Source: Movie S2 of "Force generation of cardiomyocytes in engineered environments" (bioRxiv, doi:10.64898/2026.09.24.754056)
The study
The authors culture human iPSC-derived cardiomyocytes on polyacrylamide gels of 10 kPa (physiological) or 30 kPa (fibrotic-like), unpatterned or with 15 × 105 µm adhesive rectangles, and measure traction forces and sarcomere movement.

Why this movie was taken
It is the example of one spontaneously beating cell on a patterned 10 kPa gel; Movie S1 is the unpatterned counterpart. Left: 0.1 µm red-fluorescent beads in the gel, shown in grey. Center: traction map computed from bead displacement relative to the first frame, so it starts blank; no colour bar is shown. Right: ACTN2-citrine (α-actinin), marking sarcomere Z-discs, in grey. Beads and α-actinin were recorded one after the other, so beats may not match between panels. 60× objective, 40 Hz acquisition. Scale bars 10 µm. The printed clock runs 00:00 to 00:34, apparently min:s; whether it is real or playback time is unsure. The pattern outline is not drawn.

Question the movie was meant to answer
Where and when does the cell exert traction on the gel, and how do its Z-discs move during beating?

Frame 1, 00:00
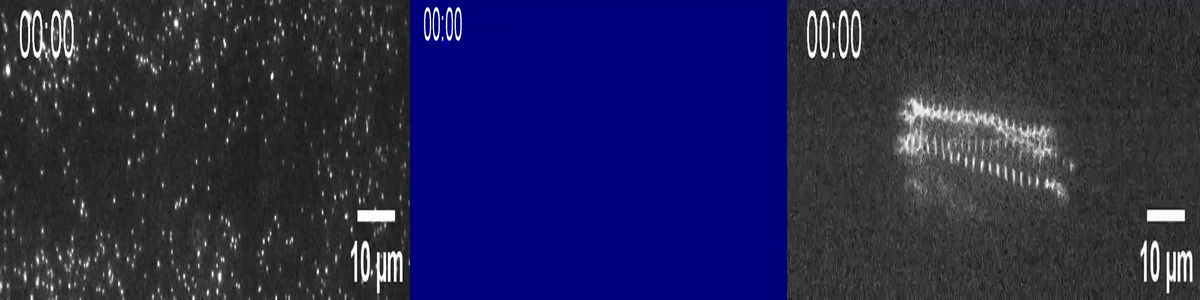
A single human iPSC-derived cardiomyocyte sits on a gel soft enough to deform when it pulls. In cardiomyocytes generally, each spontaneous action potential raises cytosolic calcium, which frees actin sites for myosin. The heads then slide actin inward, drawing neighbouring Z-discs together until calcium is pumped away and the sarcomeres re-lengthen. Sarcomeres in series form a myofibril, whose shortening reaches the gel through integrin adhesions. The experiment asks how that internal shortening becomes traction, on an adhesive rectangle meant to align the cell.

α-Actinin shows that this cell has built a few roughly parallel myofibrils along one axis, spanning about 40–45 µm, well short of the 105 µm pattern length. The lower prominent myofibril has evenly spaced Z-discs, roughly 2 µm apart, so its sarcomeres are well registered; the upper one is brighter and more crowded. Signal thickens where the myofibrils end, especially at one end, probably where they anchor to the membrane and adhesions. Fainter material alongside may be immature or out-of-focus myofibrils.

One frame cannot show whether the cell is between beats. The traction map is blank because this frame is its own reference, so any steady resting tension is invisible, and later maps will report only changes from this moment.

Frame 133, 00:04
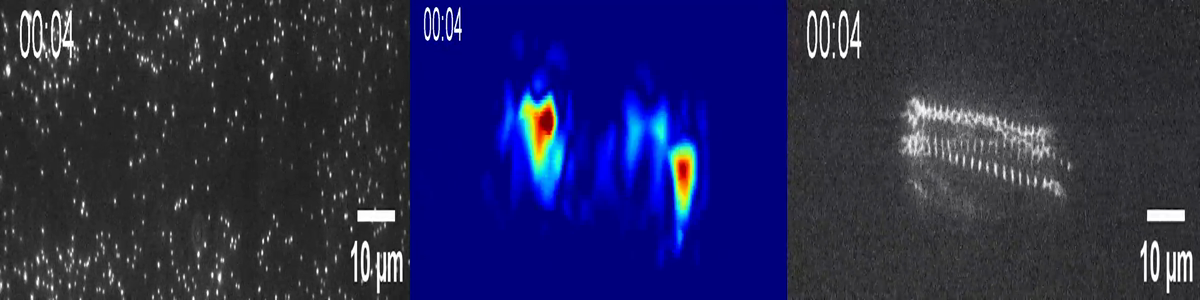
The cardiomyocyte is beating: it completes two pulls on the gel, near 00:01 and between 00:02 and 00:03, and a third is close to its peak. Beads under both ends move toward the middle of the cell by up to about 1.2 µm, simultaneously and in opposite directions. The cell therefore pulls inward from both ends, as expected if sarcomeres in series pass tension along the fibril to end adhesions. Traction is weak along the middle.

Between pulls, traction falls almost to the starting level, so the gel recoils nearly elastically as calcium presumably falls and cross-bridges detach. Any constant resting tension remains hidden.

One end holds a broad dominant site, while traction at the other is split between inner and outer sites. The inner site flares once as each pull builds and again as it is released, whereas the outer leads near the peak. Nearby beads move smoothly through the first flare, so reconstruction probably exaggerates it.

In their separate recording, the α-actinin-marked myofibrils shorten by about 7% twice and begin a third contraction. At each relaxation, one or a few sarcomeres spring more than 0.5 µm beyond resting length and then recover, a known behaviour of such cells called popping (PMC13574337).

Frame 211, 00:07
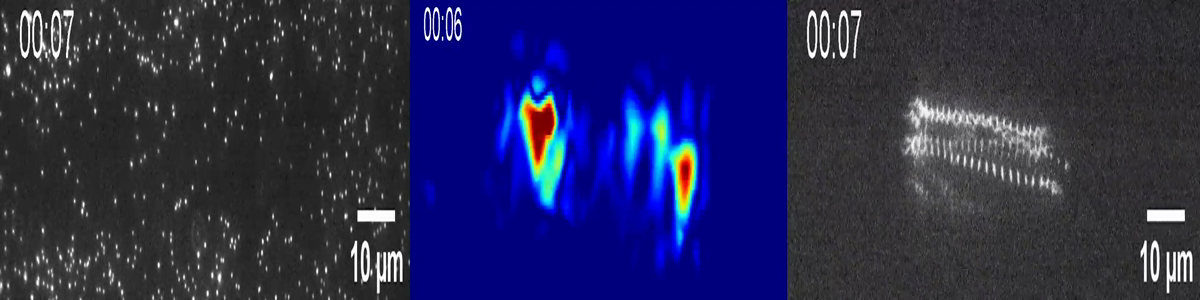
The cardiomyocyte completes a pull, relaxes for a little over a second of clock time, then contracts again, so its beats are discrete twitches separated by near-complete rest. Traction collapses to almost nothing, then builds at the same sites near the myofibril ends, which suggests the same adhesions are reused.

The balance at the split end follows beat phase. As the new pull builds, the inner site briefly leads; at high traction the outer dominates, and in the previous release the inner jumped to saturation just before rest. Different adhesions may load and unload at different times, but the beads beneath the inner site are displaced most at peak force, when its mapped traction is comparatively low. The map therefore does not rank these sites reliably.

The α-actinin-marked myofibrils contract fully at about 00:05, re-lengthen, pause and contract again by 00:07, each time drawing their ends together by roughly 2.3–2.7 µm, about 6–7%. During the first relaxation, one sarcomere toward the split end jumps about 0.6 µm beyond its resting length while most others are still re-lengthening, and then shortens back over the pause. Separate recording prevents matching these beats to the traction.

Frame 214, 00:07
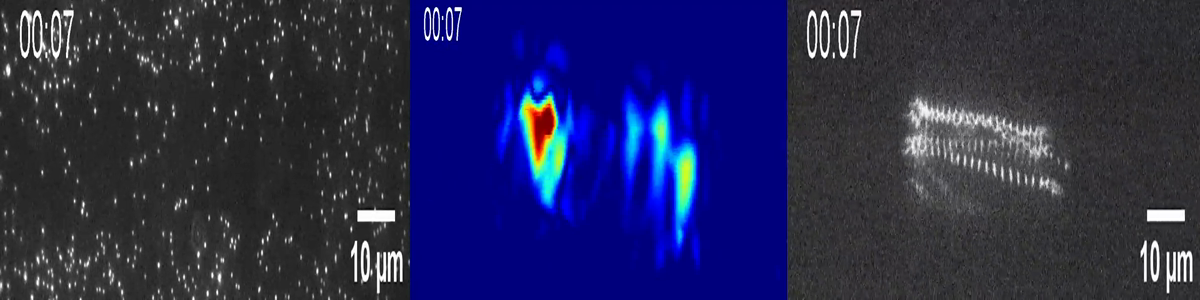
The cardiomyocyte is at the turning point of this pull, with release only just beginning. Within about a tenth of a second of clock time, mapped traction at the outer site of the split end drops from near the top of the scale to an intermediate level, the inner sites weaken only slightly, and the saturated patch at the opposite end shrinks.

The gel itself had scarcely recoiled when the outer site first dropped: the most displaced beads at both ends had given back only a few percent. An elastic gel that is still almost fully stretched cannot have lost much load, so the sharp outer-site drop is probably largely a reconstruction effect and not an adhesion letting go first.

Calcium is probably being pumped away as cross-bridges detach. In isolated myofibrils, force first declines slowly at constant sarcomere length, and rapid relaxation then starts when a few weaker sarcomeres suddenly give (PMC7932984); the small recoil here resembles that early phase. The separately recorded α-actinin myofibrils are near maximum shortening, about 2.7 µm in total, so they too are at the turn of a contraction, by coincidence.

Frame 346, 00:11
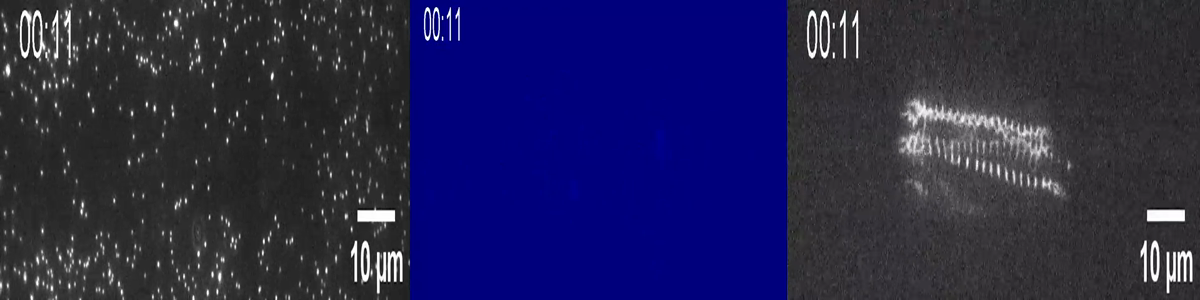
The cardiomyocyte finishes one twitch, rests, contracts again around 00:09 and is back at rest by 00:11. Traction returns almost to the reference level, so the cell shows no net build-up of tension or lasting bead displacement from beat to beat.

Release is not uniform. In both twitches the inner site of the split end surges as the outer fades. Bead motion supports the order of release if not the size of the surge: at each end, beads toward the tip spring back sooner, while those nearer the cell centre lag. A faint inner trace then develops and lingers through both rests. During them, the beads settle slightly outward from their frame-1 positions, so the reference frame probably caught the cell with a little tension.

In the separate recording, the α-actinin-marked myofibrils relax, contract fully twice more and are about half re-lengthened by 00:11. Relaxation again begins with individual sarcomeres overshooting by 0.5 µm or more, and the most stretched sarcomere differs between beats. Such uneven giving could contribute to the uneven unloading at the adhesions.

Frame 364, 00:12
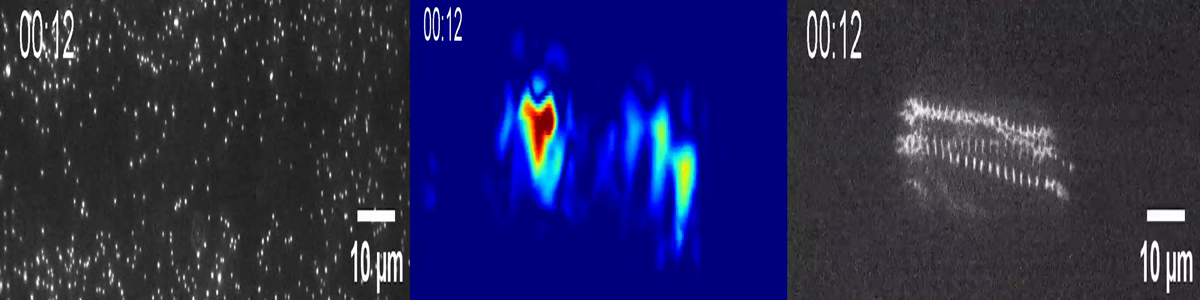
The cardiomyocyte goes from rest to a strong pull in well under a second of clock time. At the split end, mapped traction appears at the inner site first, the outer joins, and then the outer overtakes as the inner drops abruptly while total pull is still rising; by 00:12 the inner has partly recovered.

The abrupt drop is probably not an adhesion letting go. As mapped inner traction falls by about two-thirds, the beads beside that site keep moving inward without a break. On a linearly elastic gel, such smooth motion should not produce a flare and collapse. Bead matching can fail where displacement is large and local (PMC9216574), and beads are sparse beneath this cell. Calcium probably activates all the myofibrils nearly together.

The opposite end comprises two adjoining sites: its tip loads first, then the strongest traction shifts inward by several micrometres and saturates the map. Beads toward the tip do move slightly ahead of those farther in, so this inward sequence is better supported.

α-Actinin shows the tail of a contraction: the myofibrils re-lengthen from about half-shortened to rest, while two neighbouring sarcomeres overshoot by roughly half a micrometre and then recover.

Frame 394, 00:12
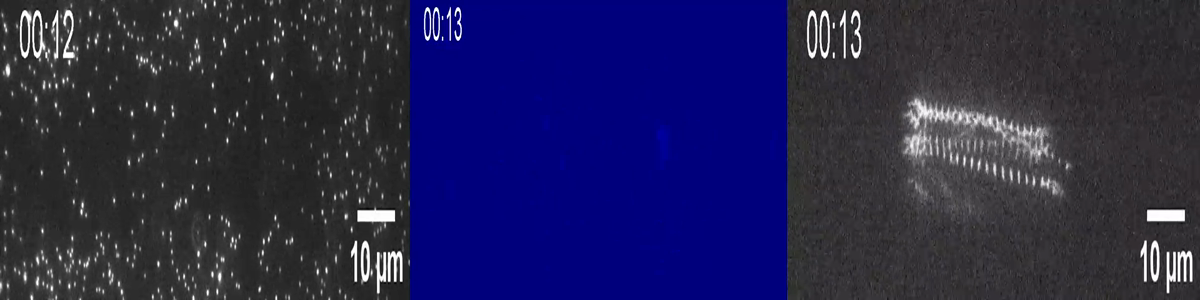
The cardiomyocyte ends this pull and relaxes almost completely in about half a second of clock time. Traction first holds near its peak, with the outer site of the split end still gaining slightly, then falls steeply at the opposite end and the outer site. As they unload, the inner site jumps from intermediate traction to saturation and is the strongest one left before traction disappears.

The inner site therefore flares on both the rise and the fall, which looks like an adhesion working only at intermediate force. The gel does not support that literally: its inner beads are displaced most at peak pull. They do recover later than beads at the tips, however, so the inner region probably unloads last even though the surge is exaggerated. Calcium removal, probably by SERCA and the sodium-calcium exchanger, would let cross-bridges detach while gel and titin recoil.

After a fully blank rest, a very faint trace returns at the inner site, close to noise. The α-actinin-marked myofibrils stay extended for the first half of this interval, then contract by about 6%, both ends drawing inward while the gel is unloaded, because this is a separately recorded beat.

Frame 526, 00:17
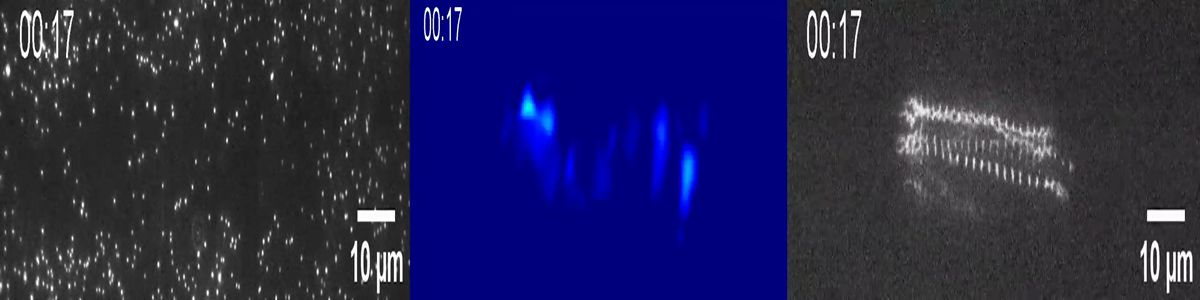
The cardiomyocyte pulls around 00:13 and again around 00:15, unloads almost completely between and after these twitches, and is in the early rise of another at 00:17. These two pulls follow their predecessors unusually closely, and they displace the gel about 10% less than the pull at 00:12. Calcium-release channels need time to recover between beats, and release increases with rest (PMC3563653), so a short pause may leave less calcium to activate the sarcomeres.

The split end behaves alike in both pulls: its inner site flares during the rise, the outer dominates near the peak, and the inner surges again during release. The cell is therefore not switching adhesions from beat to beat. At 00:17 both outermost sites lead while traction is still low, consistent with loading that starts at the tips.

The α-actinin-marked myofibrils contract three times in their separate recording, re-lengthening after each, and only begin to shorten again at 00:17. A different sarcomere is the most stretched in each relaxation, overshooting by about 0.5–0.75 µm. Changing the weak link from beat to beat may spare any one sarcomere from repeated overstretch (PMC13574337).

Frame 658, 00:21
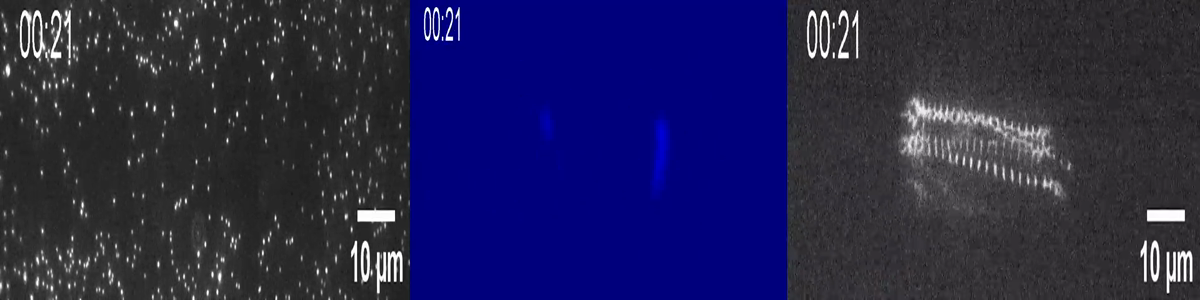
The cardiomyocyte continues discrete twitches: the pull begun at 00:17 peaks and is released by about 00:18, another peaks near 00:19, and traction disappears by 00:20. Full recoil after every pull still argues against tension building up.

The split end repeats its sequence in both twitches. The outer site appears at the lowest traction, the inner flares part-way up, the outer leads at the peak, and the inner surges as the outer fades. At 00:18 that surge greatly exceeds traction at the opposite end. Whole-cell forces should balance, and beads at the two ends are still displaced in near-equal opposite directions, so the imbalance is probably a reconstruction error and not a real handover of load.

After the blank rest, faint traction returns at the inner sites of both ends by 00:21 while the beads sit marginally outward of their starting positions. That favours relaxation below the reference state over a new contraction.

The α-actinin-marked myofibrils contract and re-lengthen twice, then begin a third shortening that has reached about 3% by 00:21. Each relaxation again starts with one or a few sarcomeres overshooting before the row of Z-discs returns to even spacing.

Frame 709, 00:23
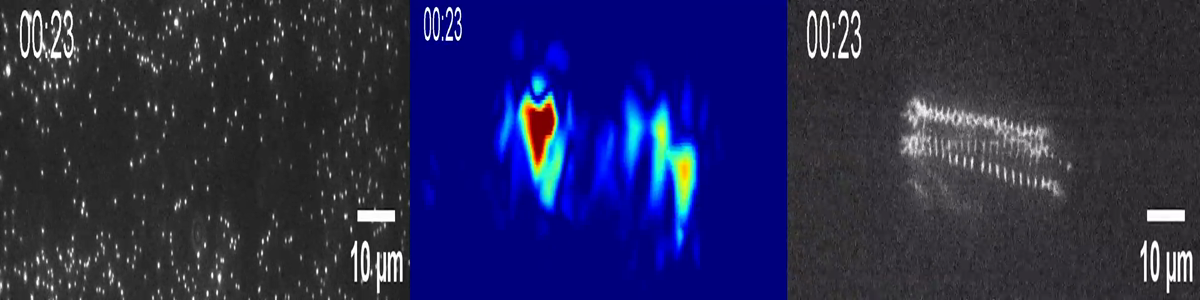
The cardiomyocyte stays at rest until just after 00:22, completing a pause of nearly three seconds of clock time, the longest so far, then fires another strong twitch. Its spontaneous rhythm is therefore irregular.

The faint paired traction persists almost steadily through the rest. The beads lie slightly outward of their frame-1 positions, by less than a tenth of a beat's displacement at each end, so the cell appears to have relaxed below a slightly tense reference. The inner trace vanishes just before the steep rise, as expected if contraction brings the gel back through that reference.

The twitch builds within a fraction of a second: the inner site leads and nearly saturates, then collapses as the outer overtakes. At the opposite end, traction grows and saturates.

The separately recorded α-actinin myofibrils show an early beat. They contract by about 7%, re-lengthen only part-way, then contract again about a second of clock time after the previous peak, reaching roughly 80% of the previous shortening. A premature beat probably finds calcium release incompletely recovered. By 00:23 they are re-lengthening, with a gap opening in the row of Z-discs as one sarcomere yields.

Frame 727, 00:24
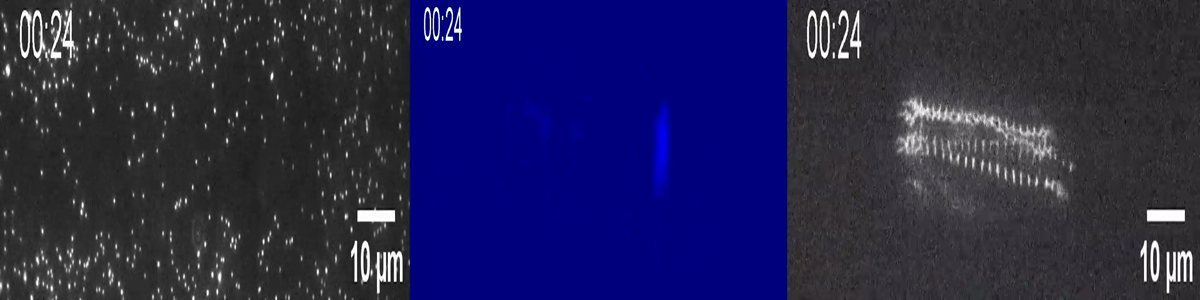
The cardiomyocyte peaks with the strongest pull so far, displacing the gel by about a tenth more than typical earlier beats, then relaxes almost completely within about half a second of clock time. This beat follows the longest pause, which fits rest potentiation: release channels recover during rest and more calcium is then released (PMC3563653). Calcium is not imaged here, so this remains an inference.

Release is not a uniform fade. The outer site of the split end gains slightly and then weakens, while the opposite end shrinks out of saturation and collapses. As they unload, the inner site surges from intermediate to near-saturating traction before falling to a faint trace. Beads toward the tips recover first at both ends and those nearer the cell centre lag, so unloading probably does run from the tips inward. The size of the inner surge cannot be trusted, because little mapped traction remains at the far end to balance it.

The α-actinin-marked myofibrils re-lengthen by about 4% after their early beat. One mid-fibril sarcomere overshoots by almost 0.9 µm, leaving an obvious gap between Z-discs, and shortens again while its neighbours return to rest.

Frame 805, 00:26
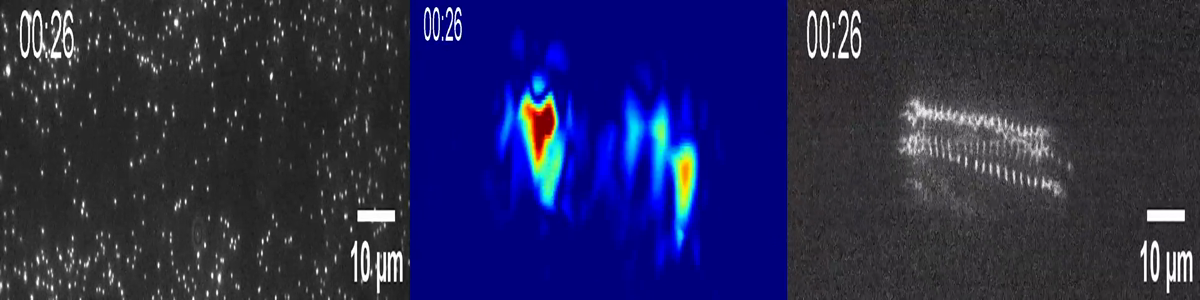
The cardiomyocyte rests for about two seconds of clock time, then contracts, loading both ends within about half a second. Faint paired traction persists at the inner sites through the pause, with the beads slightly outward of their starting positions, again favouring relaxation below the reference state. The trace is lost at onset, which fits the gel passing back through that reference.

At the first clear rise the outer site of the split end is ahead, then the inner flares past it and collapses as the outer takes over again. The opening lead of the outer site matches the tip-first motion of the gel. At the opposite end, the strongest traction shifts inward from the tip and saturates, another repeat of that sequence. Weaker traction also appears farther inward from the split end, perhaps where costameres couple Z-discs to the gel, or as a reconstruction artefact.

After a long extended pause, the α-actinin-marked myofibrils contract by about 7% around 00:26 and have already re-lengthened by more than half at the end. One sarcomere has just opened some 0.7 µm beyond its resting length as relaxation begins.

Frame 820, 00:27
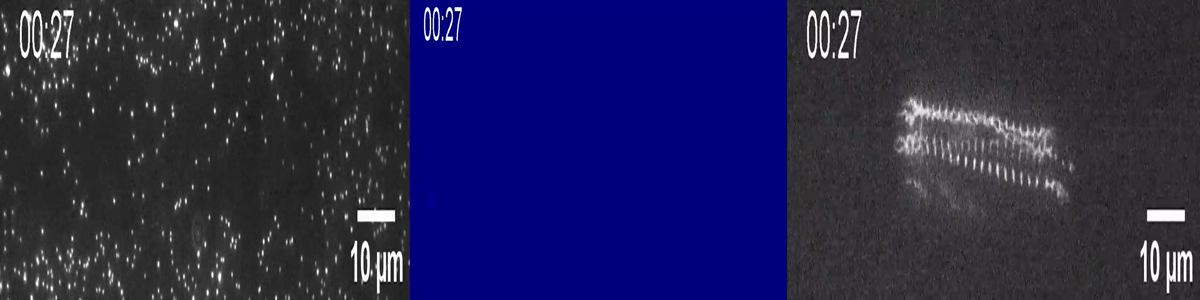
The cardiomyocyte relaxes completely within about half a second of clock time, and the release repeats its usual order. The opposite end drops out of saturation while the split end's outer site fades. The inner site then surges from intermediate to near-saturating traction before decaying and disappearing last. This has marked every release so far, so it is tied to the relaxation phase of each beat and not to chance variation. The surge again far exceeds traction at the opposite end although the two ends of the gel recoil together, so reconstruction error probably sets its size.

The map is now fully blank, without the faint paired trace that persisted before this pull. The beads are back near their frame-1 positions at this moment, so a blank map need not mean that the cell has finished relaxing; it may only be passing through the reference state.

The α-actinin-marked myofibrils complete their re-lengthening, gaining about 3% as both ends move outward. The sarcomere that yielded at the start of relaxation shortens back toward the others, so the Z-disc spacing becomes more even again.

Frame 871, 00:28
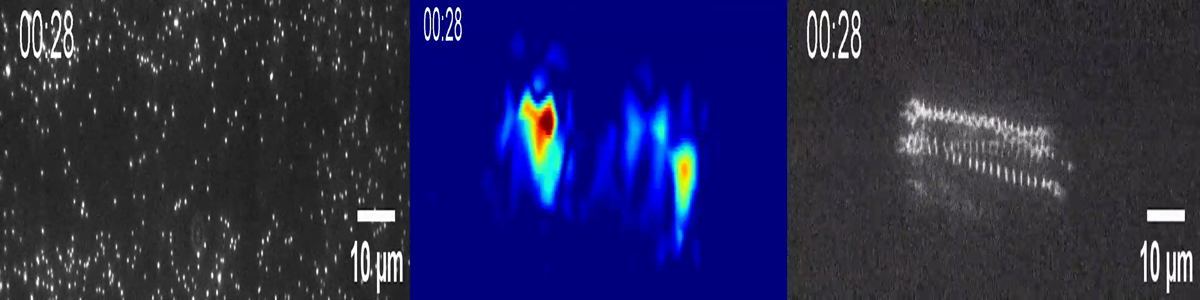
The cardiomyocyte rests for about a second of clock time, then fires another strong twitch. As the rest begins, the blank map gives way to the faint paired trace, which holds and then dims just before traction rises. Over the same pause the beads drift slightly outward, past where they stood in frame 1, and then turn inward with the next pull. A slow tail of relaxation below a slightly tense reference therefore explains the trace better than new tension, although it is close to noise.

Calcium probably then activates cross-bridges quickly. At the split end the inner site leads through mid-rise before weakening as the outer takes over, and a patch appears farther inward. At the opposite end, the tip barely leads before the inner position saturates, repeating that inward shift.

The α-actinin-marked myofibrils make their deepest contraction of the recording so far, about 7–8%, around 00:28. By the end they are more than halfway back, and three sarcomeres near the end opposite the split end have yielded in quick succession, two of them by about 0.8 µm.

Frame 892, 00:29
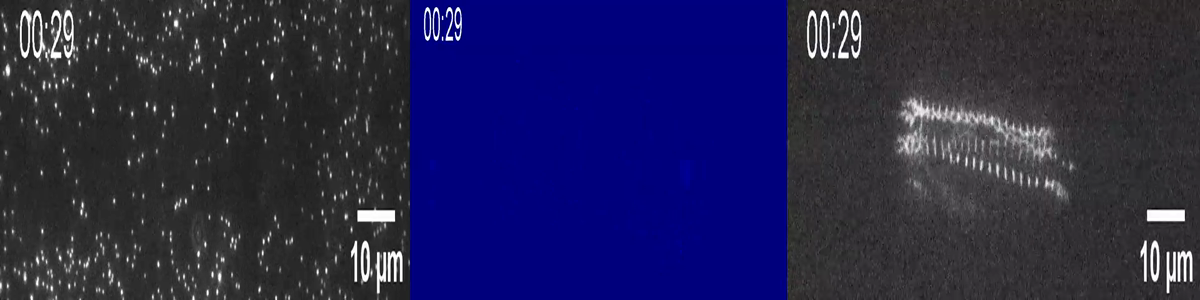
The cardiomyocyte tops out this pull and relaxes almost completely within about half a second of clock time. Traction at the opposite end first spreads farther into saturation while both split-end sites gain slightly. It then falls to intermediate as the outer site drops and the inner site surges to saturation, fades and outlasts the others.

The inner site flares in both the rise and the release of this twitch, at intermediate gel displacement each time, and is weaker at the peak between. A feature that tracks how far the gel has moved, while neighbouring beads move without a break on the way up, points to displacement or reconstruction error more than to myofibrils exchanging load. The real asymmetry is milder: tip beads return sooner, and beads nearer the cell centre later, than they moved in.

Traction now nearly vanishes, as expected while the gel passes the reference level. The α-actinin-marked myofibrils regain about 3% of their length, and the sarcomeres that overshot shorten back as spacing evens out, probably as titin recoils and late sarcomeres finish relaxing.

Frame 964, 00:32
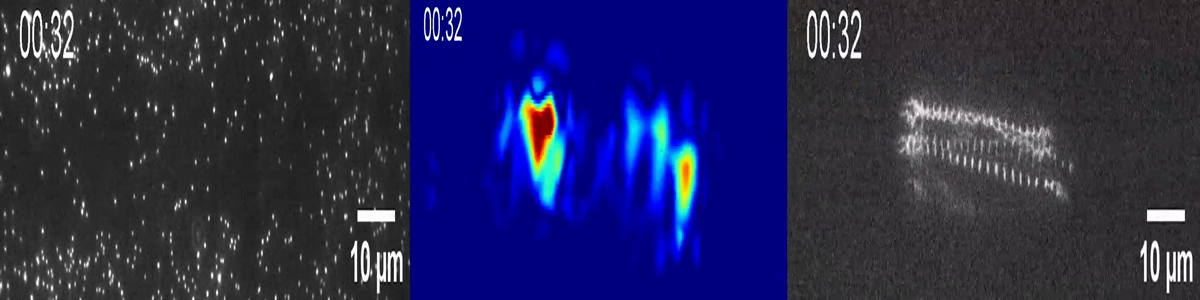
The cardiomyocyte rests for nearly two seconds of clock time, then fires another strong twitch. After the fast release, the faint paired trace builds gradually at the inner sites, plateaus, then disappears as traction begins to rise. The beads meanwhile creep outward past their frame-1 positions, so this is probably a slow tail of relaxation, as residual cross-bridges detach and the gel and titin finish recoiling, reversed as calcium returns.

In the rise, the split end's outer site is ahead at the first clear traction, the inner site flares past it, then halves as the outer overtakes and partly recovers near the peak, while a patch grows farther inward. Tip-first loading and an inward shift into saturation recur at the opposite end, and the gel's tip-first motion makes that sequence the more credible one.

The α-actinin-marked myofibrils stay extended at first, then make one full contraction of about 7% near 00:31, re-lengthen and are just starting another at 00:32. As relaxation began, one sarcomere in the half of the fibril opposite the split end jumped about 0.7 µm past its resting length and then returned.

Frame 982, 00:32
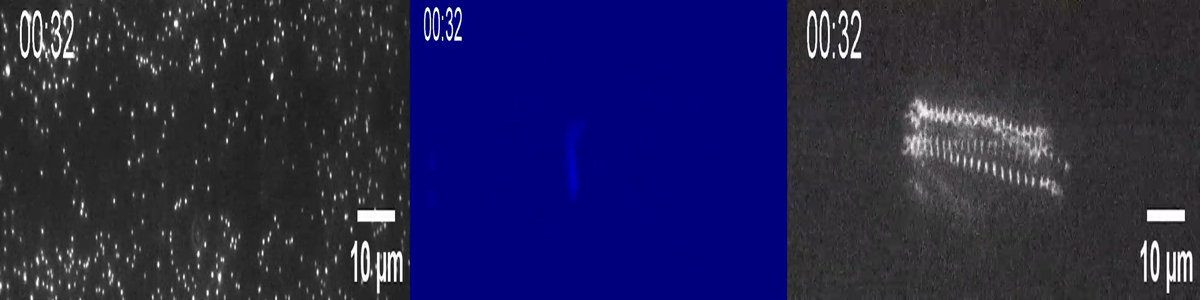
The cardiomyocyte relaxes almost completely within about half a second of clock time, and the release sequence recurs as in every earlier twitch. The split end's outer site is already losing load while the opposite end stays saturated. The opposite end then weakens, and the inner site jumps to near-saturation before falling to a trace about a tenth of a second later. Such repeatability argues against random beat-to-beat variation. Beads at the tips recoil before those nearer the cell centre, so release probably does proceed inward, but the jump itself is larger than the gel's motion supports.

The last faint trace lies well inward of the opposite end's main sites, where no strong traction was seen during the pull. An unpaired trace there cannot show balanced resting tension and is near noise.

The α-actinin-marked myofibrils shorten by about 6–7%, both ends drawing inward with Z-discs in register. They contract while the gel is unloading, because this is a different, separately recorded beat.

